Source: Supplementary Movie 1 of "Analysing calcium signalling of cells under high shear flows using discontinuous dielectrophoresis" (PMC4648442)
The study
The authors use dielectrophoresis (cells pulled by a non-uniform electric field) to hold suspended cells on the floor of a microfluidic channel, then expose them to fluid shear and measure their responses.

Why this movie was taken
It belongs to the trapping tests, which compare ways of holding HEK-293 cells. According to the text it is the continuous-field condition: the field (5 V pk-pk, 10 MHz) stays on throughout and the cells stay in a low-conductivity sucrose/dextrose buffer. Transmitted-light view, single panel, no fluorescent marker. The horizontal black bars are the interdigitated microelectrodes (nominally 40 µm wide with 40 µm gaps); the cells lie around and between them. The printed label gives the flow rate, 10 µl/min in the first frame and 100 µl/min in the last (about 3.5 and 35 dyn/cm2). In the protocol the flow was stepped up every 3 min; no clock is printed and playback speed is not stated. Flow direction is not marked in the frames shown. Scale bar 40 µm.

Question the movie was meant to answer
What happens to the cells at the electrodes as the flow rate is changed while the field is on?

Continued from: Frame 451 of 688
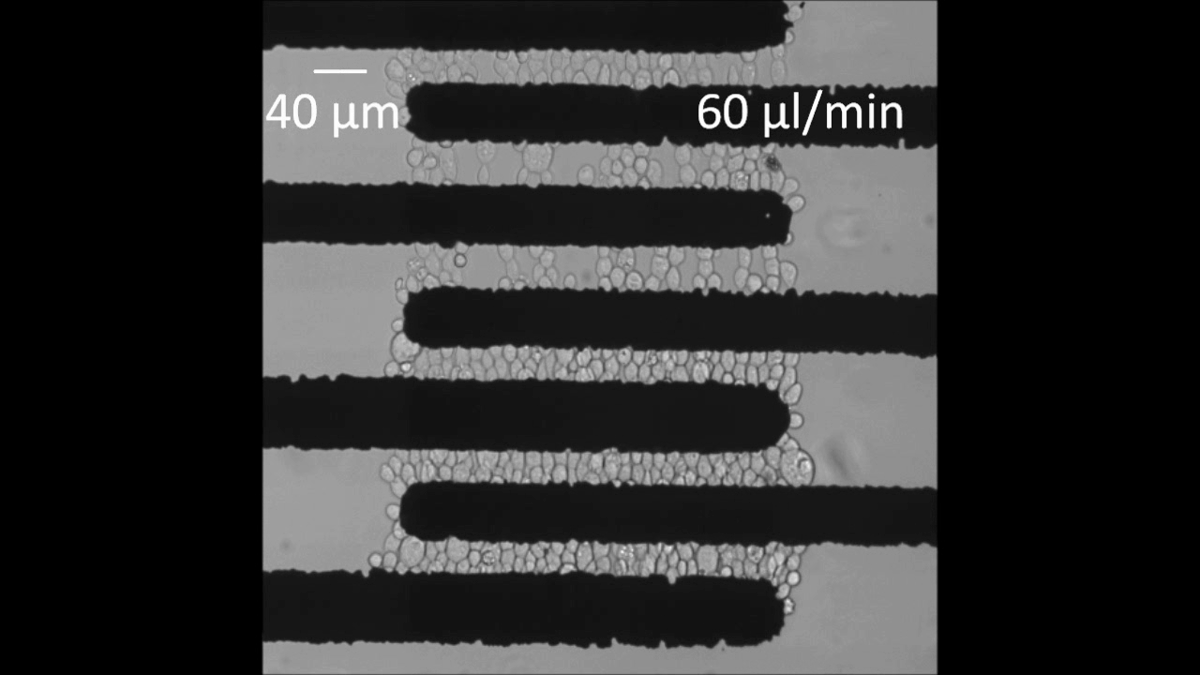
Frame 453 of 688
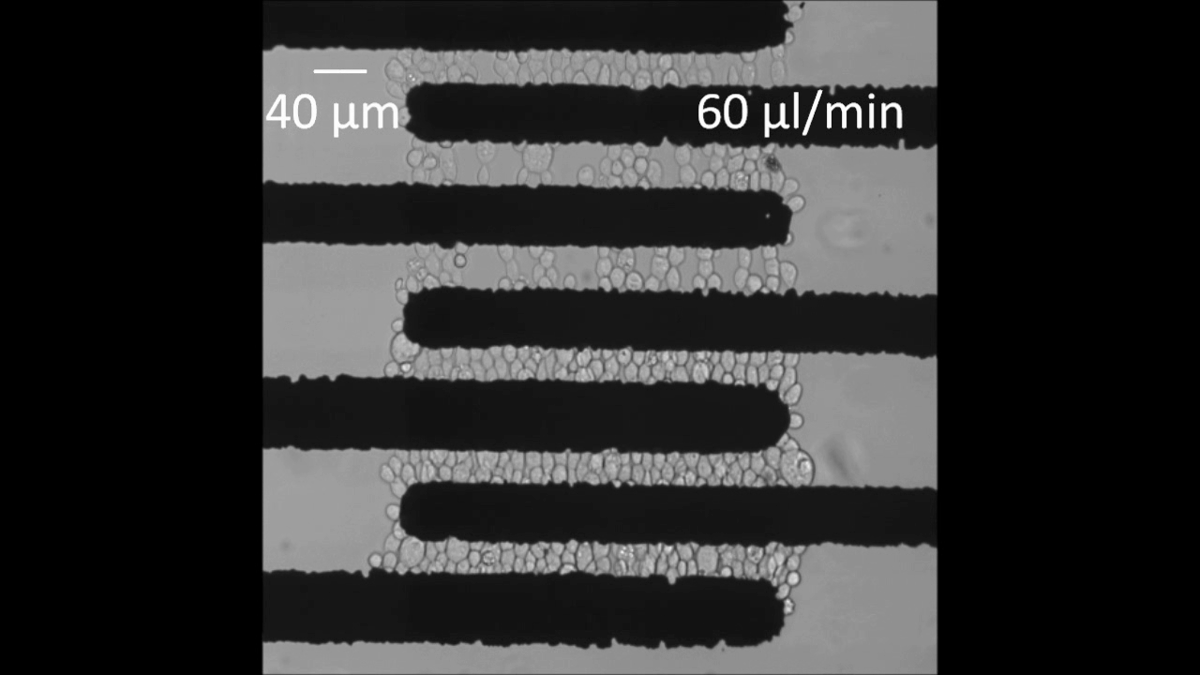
The HEK-293 cells do not visibly change over these two frames at 60 µl/min. Every cell I can follow keeps its site and neighbours, including the large rounded cell or clump in the second gap and the small round cell in the third. The rearranged layout is therefore not still visibly shifting, which fits the suspected cut at the step, but the interval is too short to test retention at about 21 dyn/cm2.

In the packed lower gaps, neighbouring cells meet along flattened borders, and none of these contacts opens or slips. Soft cells pressed together by the field would be expected to pack this way, and neighbours probably shield one another from some of the drag. Flattened contacts alone do not show that the cells have formed adhesive junctions. Slight differences in outline between some first-gap cells are too small to count as deformation.

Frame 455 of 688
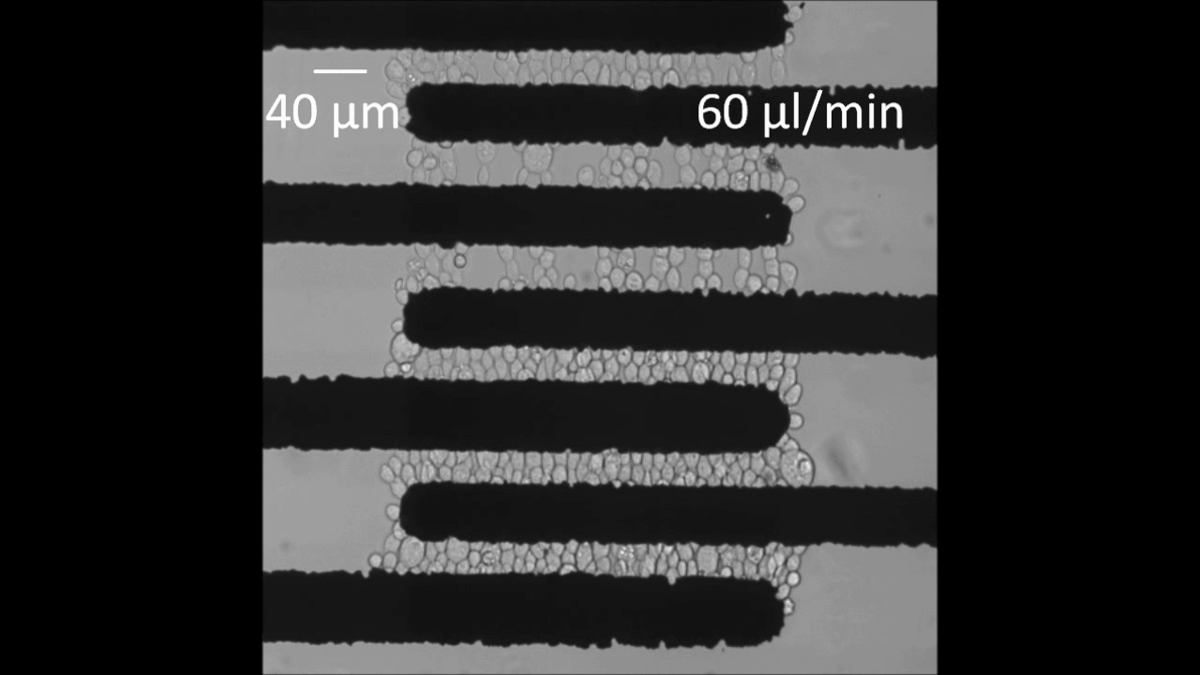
The HEK-293 cells again show no visible change at 60 µl/min. In the third gap, where the sparse chains leave cells most open to the stream, every bridge stays joined from edge to edge, and the lone cell on the lower electrode edge keeps its site. The packed rows below also keep the same neighbours and borders.

Two more frames add little to the case for retention at about 21 dyn/cm2. They do show that the thin chains, which have few neighbours to shelter them, are not visibly sliding or bending at this moment, as expected if the field holds each cell to the electrode or to the next polarised cell. Any calcium or other internal response to the higher shear would not be visible without a marker.

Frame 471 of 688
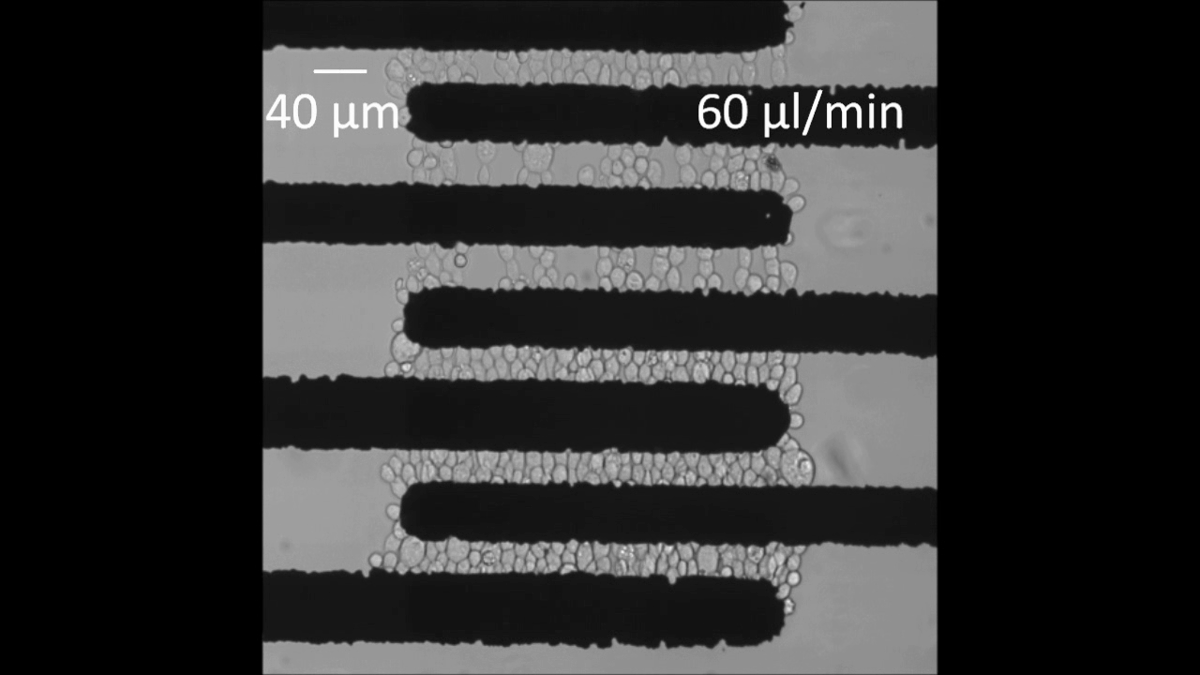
The trap keeps holding against about 21 dyn/cm2, with no HEK-293 cell visibly leaving, arriving or sliding along an electrode edge. Cells and electrodes shift together very slightly, which is image movement rather than slipping.

The largest cells now offer a useful comparison. The big rounded cell or clump in the second gap and the large cell at the right-hand end of the fifth gap both stay put, although they present more area and probably stand taller in the stream. Near a wall, drag is expected to rise roughly with the square of cell radius, and dielectrophoretic force with its cube in a similar field gradient, so size need not make a cell easier to dislodge. Contact with neighbours or weak adhesion could also help.

The dark clump in the second gap remains too, so retention alone does not show that a cell is healthy. No outline shows new blebbing or progressive stretching.

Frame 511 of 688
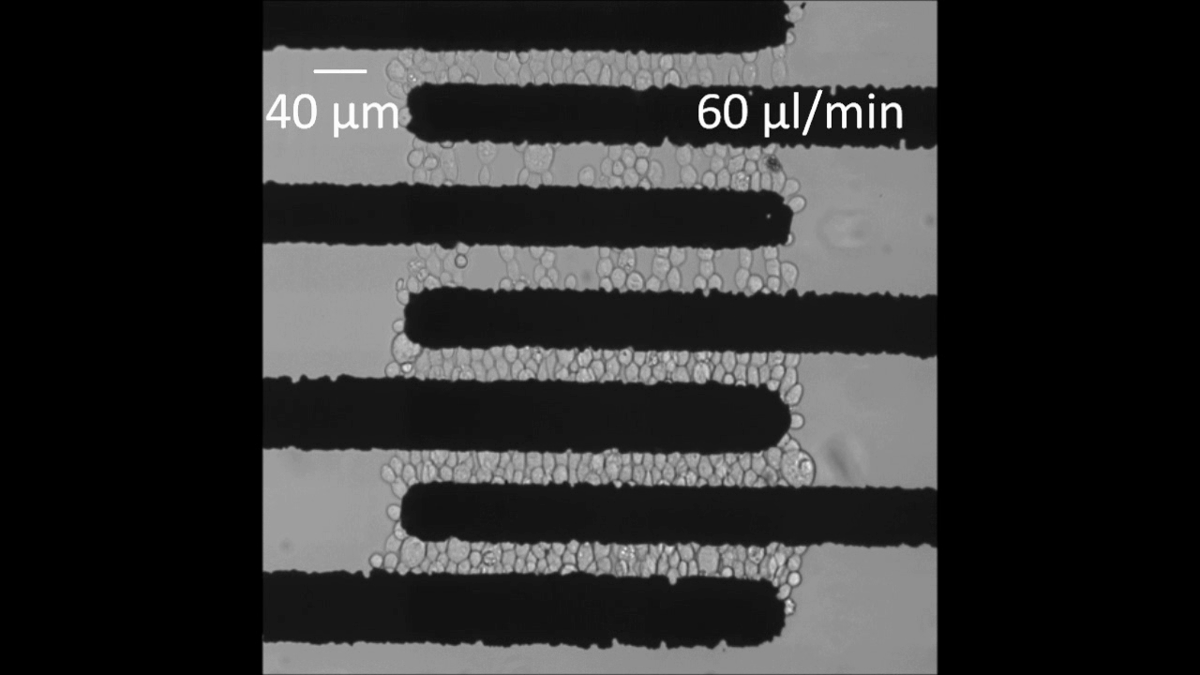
The HEK-293 cells still balance drag at about 21 dyn/cm2. None leaves, joins or slides, so the losses and rearrangements seen at the step to 60 µl/min have not turned into steady erosion. The record at this flow now covers about half as many frames as the previous step did, which makes the case for retention stronger than the earlier brief intervals could.

The small round cell in the third gap is informative. It rests against a smaller cell on the upper, downstream electrode edge and does not reach the opposite edge, so a complete bridge is not needed for holding. Because the stream runs toward that edge, drag presses the cell onto its neighbour rather than pulling it away, and attraction between polarised cells, perhaps with some adhesion, need only stop it being lifted over. Its retention is thus a weaker test of the field than that of cells on the upstream edge, which drag pulls off the metal. It stays round while nearby cells are elongated, which could mean a tenser surface, a weaker local field or a non-viable cell.

Other outlines show no progressive stretching or blebbing, so no delayed mechanical failure is visible.

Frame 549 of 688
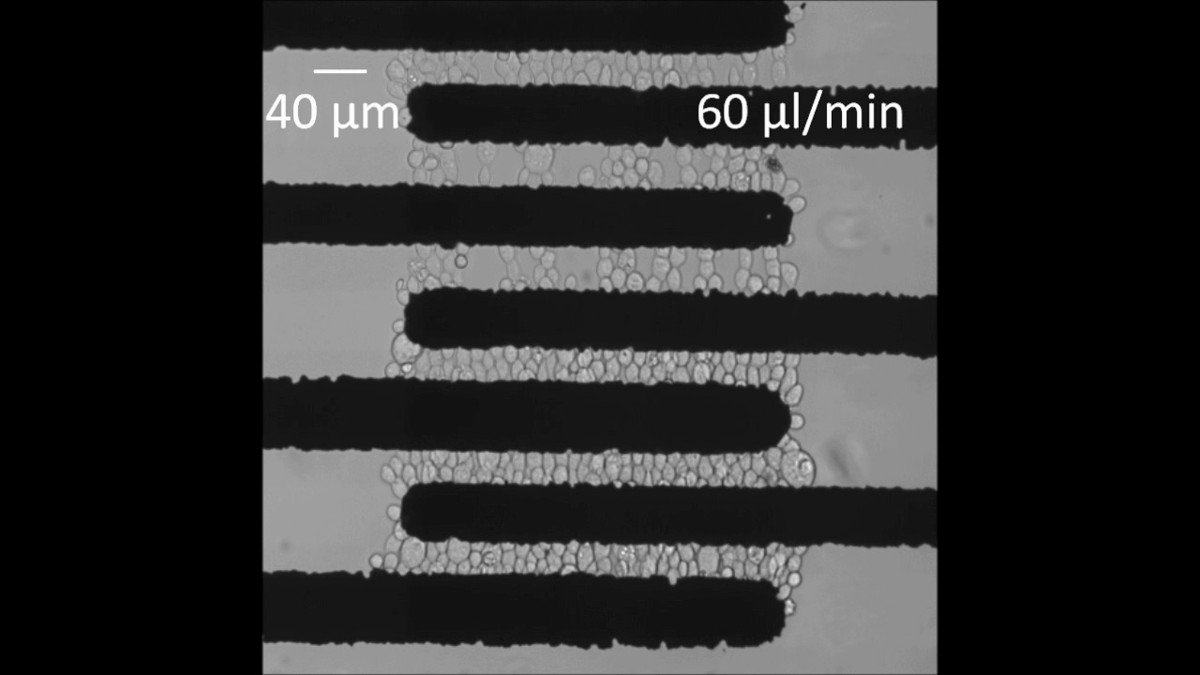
The HEK-293 cells remain in a steady balance at about 21 dyn/cm2, with none clearly leaving, arriving or sliding. This flow has now been recorded for almost as many frames as the 40 µl/min step, again without losses.

Lone cells on the lower edges of the first and second gaps show what may be shaping them. Each keeps a broad base on its electrode and tapers toward the opposite one, which is both the direction of the expected field and the direction of flow. Electrical stress could draw out the soft membrane and cortex along the field, and drag would pull the free end the same way, so the two causes cannot be separated here. The taper neither lengthens nor bends over visibly, suggesting that cortical tension balances the combined pull.

No cell visibly flattens or spreads along the floor as an adhering cell might. That favours the field as the main hold, although weak attachment without spreading remains possible.

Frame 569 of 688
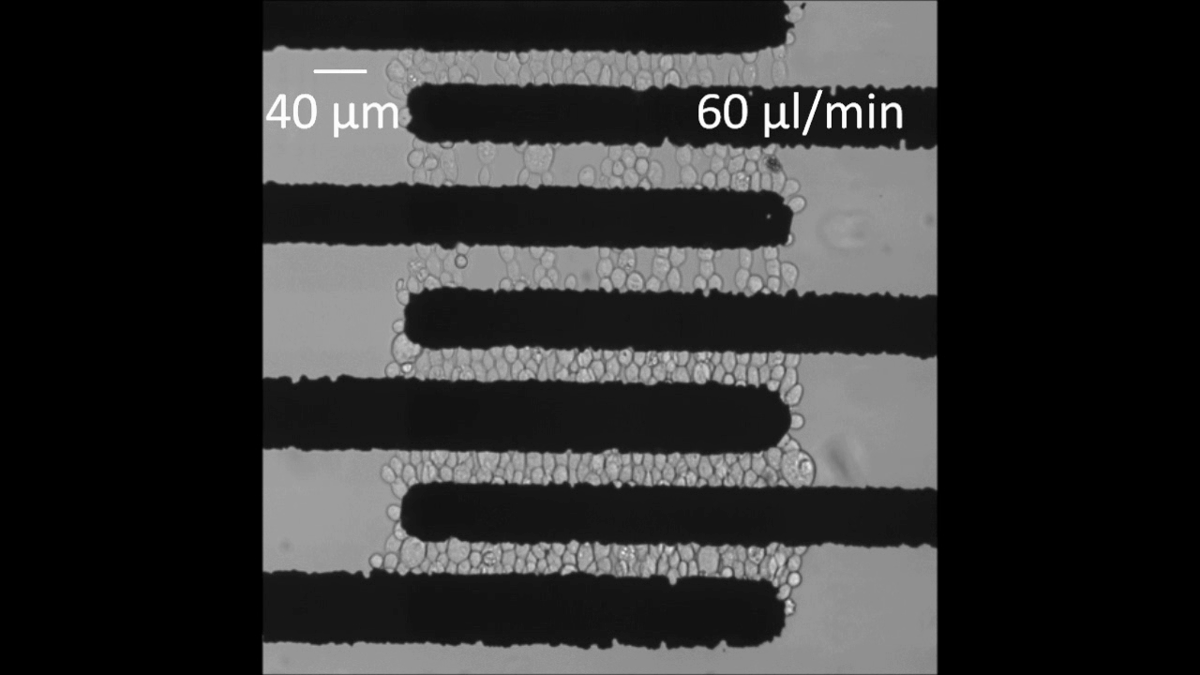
The HEK-293 cells hold their places against about 21 dyn/cm2, with no visible loss, arrival or sliding. The 60 µl/min step has now been recorded for about as many frames as the 40 µl/min step, but that probably means seconds rather than minutes. Cells carried past earlier moved about 57 µm per frame at 10 µl/min; if the stated shear applies, fluid one cell radius above the floor should move at roughly 2 mm/s, which implies a few tens of milliseconds per frame and only a few seconds per recorded step. Most of each 3 min protocol step would then lie in the cuts.

That limits what the stillness says about membrane integrity. In this low-conductivity sugar buffer, a leaky cell would lose ions, lowering its cytoplasmic conductivity and weakening its pull toward the electrodes. The lone, tapered cells on a single edge neither slip nor change shape in this stretch, which is too short to exclude slow leakage. Their presence since earlier flows is better evidence, because it spans the unseen minutes, though weak adhesion could hide a falling electrical hold.

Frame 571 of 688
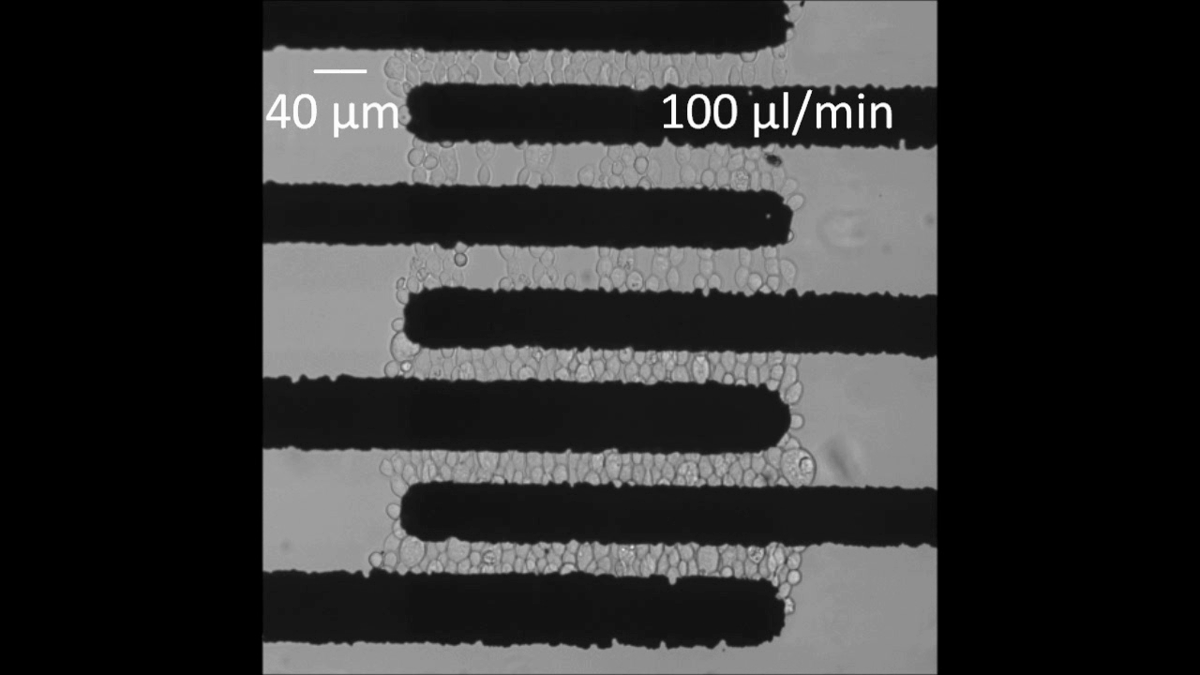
Raising the flow to 100 µl/min (about 35 dyn/cm2), ten times the starting value, does not break the hold. Most HEK-293 cells keep their sites, including the thin third-gap chains, the small round cell there and exposed cells at the electrode tips. The electrical pull, perhaps with some adhesion, therefore still exceeds drag at the onset of this step; two frames across a probable cut cannot show how long it lasts.

A few weaker sites do change. A bright cell in the upper row of the first gap is no longer recognisable, while the bright cell below it stays; it may have washed out or settled. The dark second-gap clump looks narrower and more slanted, as if turned or compacted by the flow. In the fourth gap, a large bright cell now spans more of the gap, from stretching or replacement.

Many outlines look fainter, probably because focus shifted, so this is not evidence of flattening or leakage. No clear rupture appears.

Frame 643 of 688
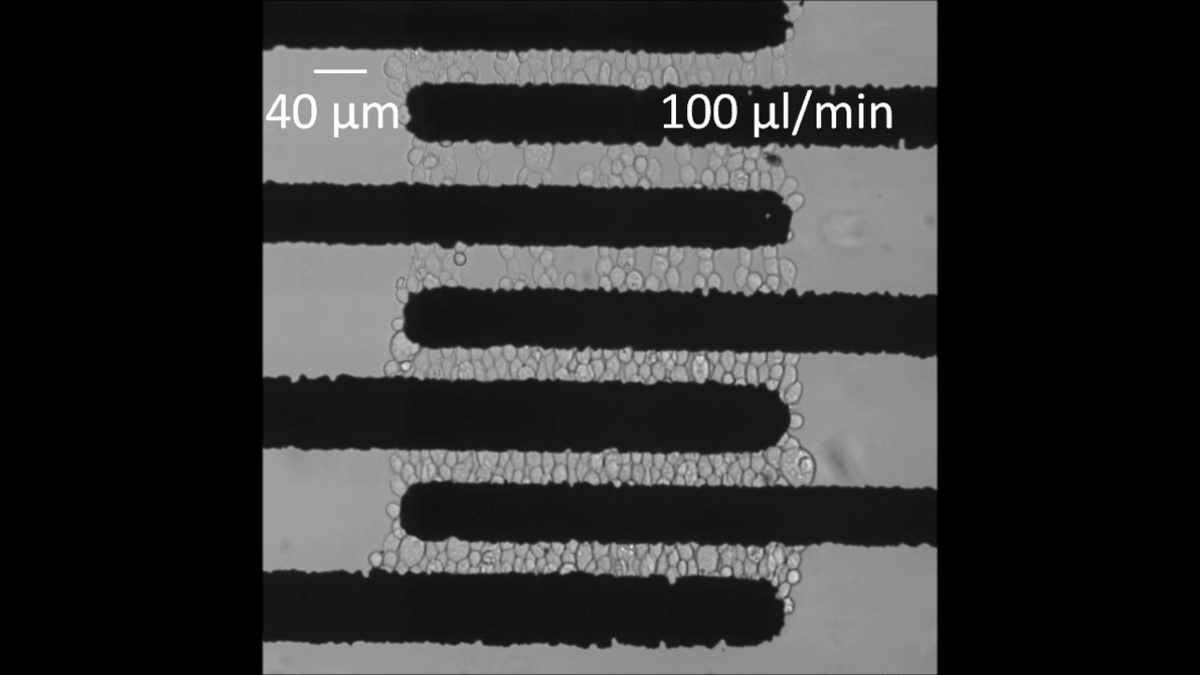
One HEK-293 cell is washed off at about 35 dyn/cm2, while the trap holds nearly all the others. The outermost cell at the left-hand end of the fifth gap keeps its place for most of the interval, then is caught as a faint smear slightly downstream of its site and is gone in the next frames examined. It did not tuck inward, because its neighbours are unchanged. This cell projected beyond the electrode overlap and touched only other cells, so its field was probably weaker and its drag less sheltered. It leaves abruptly, without visible sliding beforehand, as expected when a hold is exceeded all at once. Its loss has not loosened the row.

Elsewhere, thin third-gap chains stay joined, the small round cell keeps its side attachment, and cells on the electrode tips stay put, so electrical pull, perhaps with some adhesion, exceeds drag even for many poorly sheltered cells.

Faint outlines sharpen again partway through without the cells moving, supporting the earlier focus explanation. A cell is again distinct in the first gap's upper row, so the disappearance suspected there may have been partly optical. A lone lower-edge cell there looks more pointed, but refocusing could explain that; no clear blebbing or rupture appears.

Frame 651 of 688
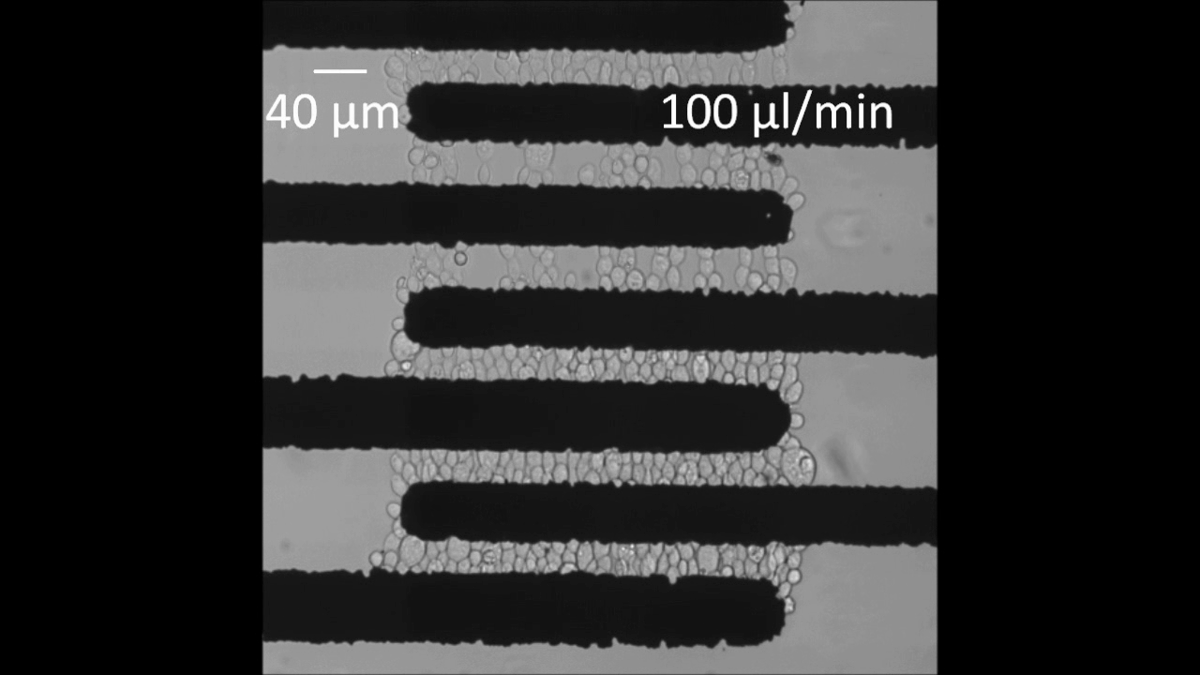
The HEK-293 cells stay in balance with the flow at about 35 dyn/cm2. None leaves, arrives or slides, and the small round cell in the third gap and the large cell or clump in the second both keep their contacts. Cells and electrodes shift together very slightly, which is image movement rather than slip. The row at the left-hand end of the fifth gap has not unravelled further after losing its outermost cell.

In laminar flow, drag on a cell of fixed shape should rise roughly in proportion to flow rate. Cells held since the start would therefore have used only about a tenth or less of their present holding capacity at 10 µl/min, so the trap probably began with a large reserve, unless adhesion strengthened during the run. No new blebbing or progressive stretching is visible, though this interval is short.

